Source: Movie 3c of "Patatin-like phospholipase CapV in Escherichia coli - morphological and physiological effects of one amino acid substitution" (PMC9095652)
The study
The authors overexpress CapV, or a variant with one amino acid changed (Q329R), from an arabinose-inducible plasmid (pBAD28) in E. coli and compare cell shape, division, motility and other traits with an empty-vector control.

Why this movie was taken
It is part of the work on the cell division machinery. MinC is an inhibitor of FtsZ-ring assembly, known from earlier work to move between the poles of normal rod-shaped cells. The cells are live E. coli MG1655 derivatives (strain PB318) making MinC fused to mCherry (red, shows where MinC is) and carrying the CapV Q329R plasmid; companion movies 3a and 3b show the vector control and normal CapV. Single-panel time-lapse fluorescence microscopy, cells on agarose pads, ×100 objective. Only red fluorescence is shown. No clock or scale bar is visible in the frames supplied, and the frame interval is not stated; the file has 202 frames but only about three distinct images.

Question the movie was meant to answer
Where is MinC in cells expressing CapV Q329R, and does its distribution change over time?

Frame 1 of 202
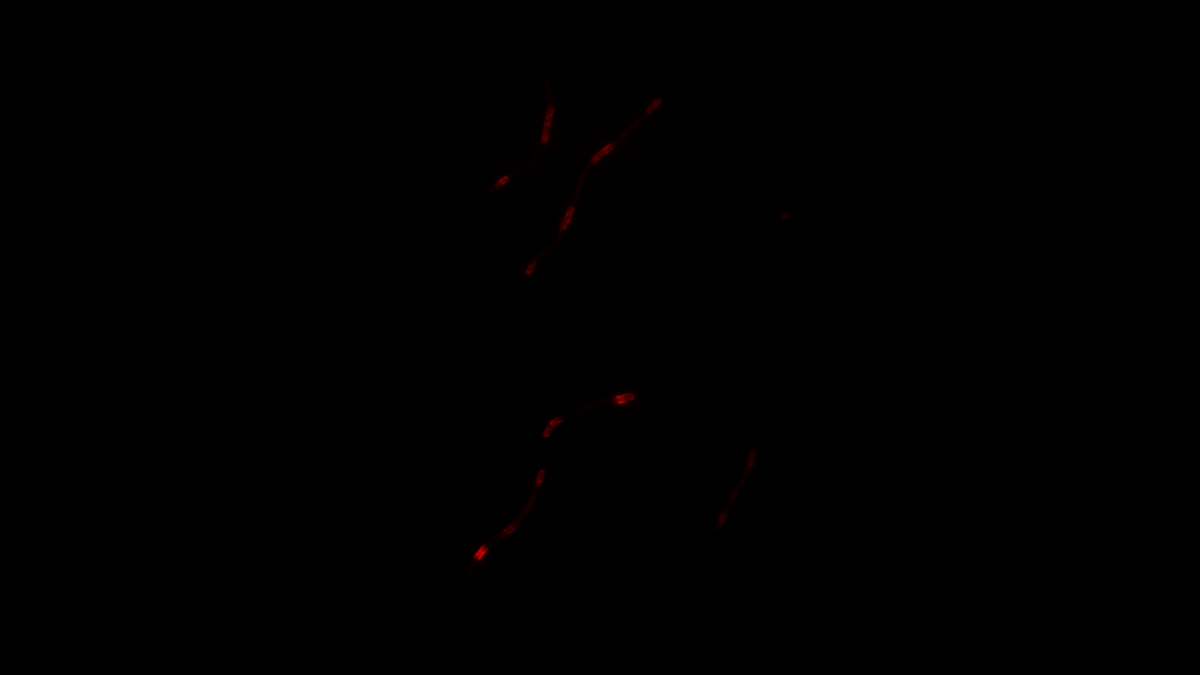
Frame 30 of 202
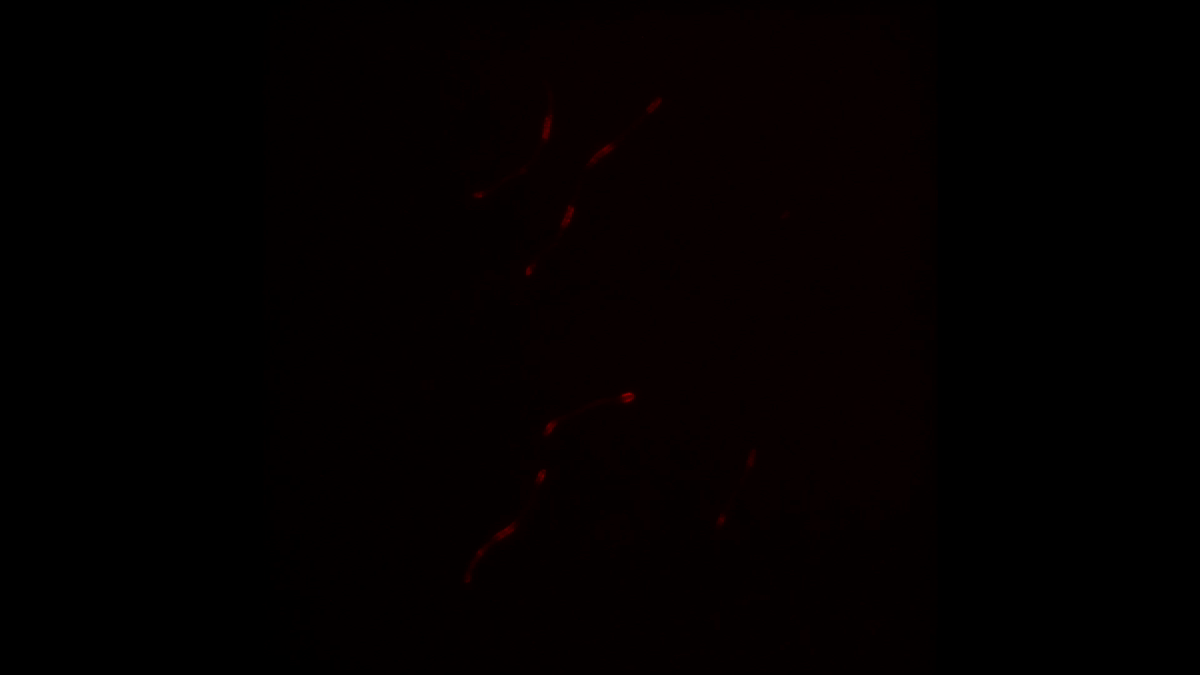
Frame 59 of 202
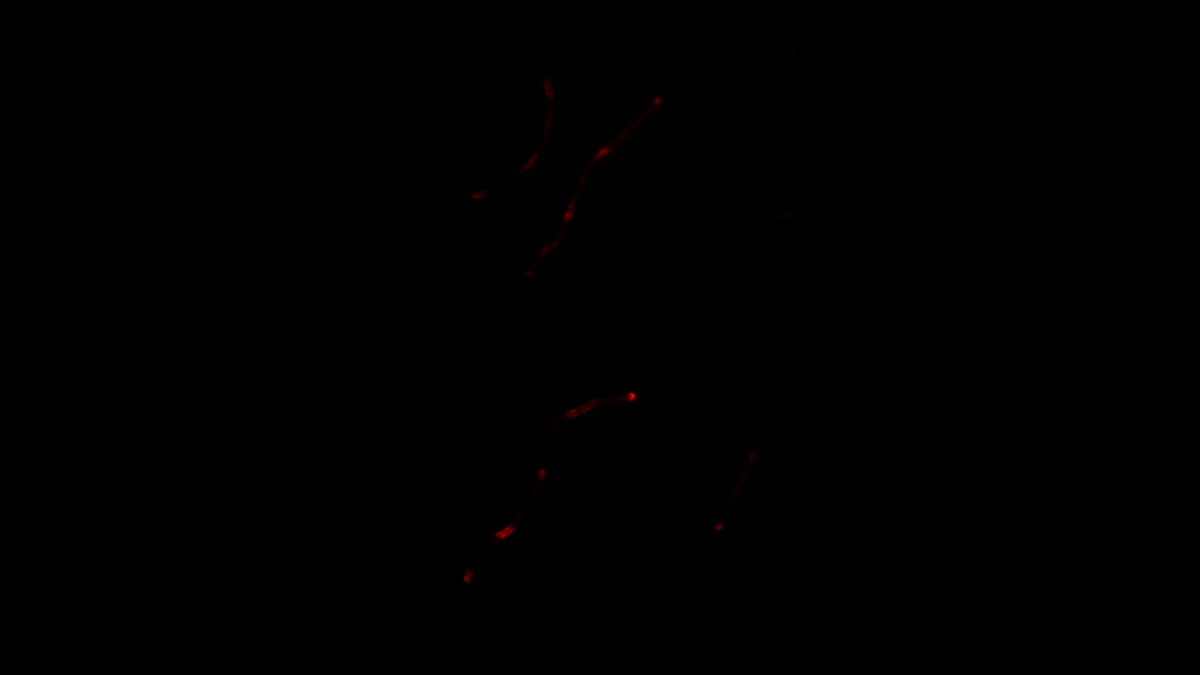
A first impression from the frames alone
MinC keeps relocating between multiple zones while the CapV Q329R cells remain undivided filaments. Seen: MinC zones shrink or empty and new zones appear at poles or in former gaps, while the filaments barely move. Earlier notes report a return to the first pattern in later exposures, which this sheet does not show. Known: MinC moves with MinD, MinE drives their release, and multi-zone oscillation occurs in filaments blocked in division by other means. Inference: CapV Q329R probably does not block division by freezing or delocalizing the Min system, so the defect may lie in FtsZ assembly or later. Excess MinC-mCherry, or a time-averaged MinC profile without a clear minimum, remains possible.

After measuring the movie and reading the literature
Division inhibitor keeps oscillating in CapV Q329R filaments
In all five long bacterial cells of this movie, made by a mutant enzyme, the division inhibitor MinC hops between several zones and returns close to its first pattern by the seventh image (about a minute), as it does in other filaments; the paper itself already reports this.

Not tested, and not testable with these files: whether CapV Q329R still makes filaments without MinC, and where FtsZ sits relative to MinC. The movie speaks to MinC movement, not to the cause of the division block.

MinC is carried by MinD and MinE and, in long cells, forms several zones that swap with the gaps between them (established knowledge). The first reader saw three images and reported relocating zones in all five filaments. The file contains seven distinct exposures, so the claim can be tested.

It holds in 5 of 5 filaments. The pattern is close to inverted by exposure 4 (correlation -0.35 to -0.67 with exposure 1) and back by exposure 7 (+0.85 to +0.95). A sine of period 5.7 exposures accounts for 86% of the change, and only 2 of 5,040 exposure orders score as high. Drift is below one pixel. With the 10 s spacing of Fig. 5c the period is about 57 s, near the paper's 50 s.

The companion movies appear mislabelled in this set: files listed as 3a and 3b are brightfield, those listed as 1a and 1b are red MinC series of rods. There MinC switched sides in 46 of 48 and 36 of 36 objects and recurred at lag 5. If the intervals match, timing in the filaments is similar or slightly slower.

Weaker parts: 'remain undivided' means little over a minute, and filaments 3 and 5 look like two separate cells. 'FtsZ assembly or later' rests on other data; the paper's FtsZ-GFP rings point to a step after ring formation. Continued oscillation does not exclude a role for MinC.

The paper already says this. Its Results state that MinC oscillation is not affected, and Fig. 5c and Supplementary Fig. 6e plot it. The Fig. 5c filament is probably filament 2 here, although outer peaks differ by 3-5 µm. Striped Min oscillation was known in ftsZ- and cephalexin filaments.

One detail goes beyond the paper. None of the five is a perfect standing wave by a strict simulation, but only filaments 1 and 5 depart far from it (index 0.43 and 0.30). This fits mixed waves known from cephalexin filaments; zones need not mean septa, though a hidden septum is not excluded. Zone spacing on the paper's axes, 11-16 µm, exceeds the published 8 µm; without a matched control or scale bar this is only a lead.

Verdict: real, correctly seen, ordinary, and reported in the source.

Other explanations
1. Noise, drift, bleaching or display scaling: under 0.02. Drift at most 0.8 px, profiles compared by shape, inversion and return in 5 of 5 filaments. Exposure 2's background is a display or encoding effect.
2. Repeated or spliced images faking the return: about 0.01. Exposure 7 resembles but does not equal exposure 1 (r 0.85-0.95), and Fig. 5c shows the same sequence.
3. Septa partition filaments into independent oscillators (the paper's suggestion): about 0.1 as the cause of the zones. Published modelling reproduces stripes without markers and the text reports no visible septa in most filaments, a few with one or two constrictions. Against my reading: the phase lag in filaments 1 and 5 could come from a hidden septum; MinC alone cannot tell.
4. Excess MinC activity or a weak time-averaged minimum causes the filamentation: about 0.1, not excluded. One-cycle averages have minima at uneven sites, too few exposures to interpret.

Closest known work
Nearest: PMC9095652 (source, opened): same movie, same observation, same conclusion that MinC oscillation continues, and a block placed after FtsZ rings. Nothing in the first reader's main claim is left as new.
PMC12263437 (opened, passages; Nat Phys 2025): standing, travelling and mixed MinD waves in filamentous and cephalexin-treated E. coli, wavelength about 8 µm. Same pattern classes; differs in the cause of filamentation and in imaging MinD. What is left: mixed patterns for MinC in CapV Q329R filaments, a new instance only.
PMC1484588 (opened, passages; 2006): reviews and models MinD stripes in ftsZ- filaments with unaltered frequency, doubled at 10 µm and tripled at 15 µm, no markers needed. Does not concern CapV.
PMC9233674 (listing only, not opened): infection-related filaments with unstable FtsZ rings; no Min claim taken from it.

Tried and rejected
Files labelled 3a and 3b as controls: brightfield, so I used the red series labelled 1a and 1b. Time-averaged MinC profiles: too few exposures. Septum from the dark gap: it separates filaments 3 and 5, consistent with two cells. Wavelength against cell width as a scale check: widths of 6.0-7.2 px include blur and settle nothing. An elongated object in a companion movie as a filament control: some zones alternate, but its exposure 1 to 4 correlation is 0.0 rather than negative, one spot never moves, and it may be a chain of rods, so it is not counted. The phase-lag simulation resamples residuals from seven points, so its intervals are too narrow.

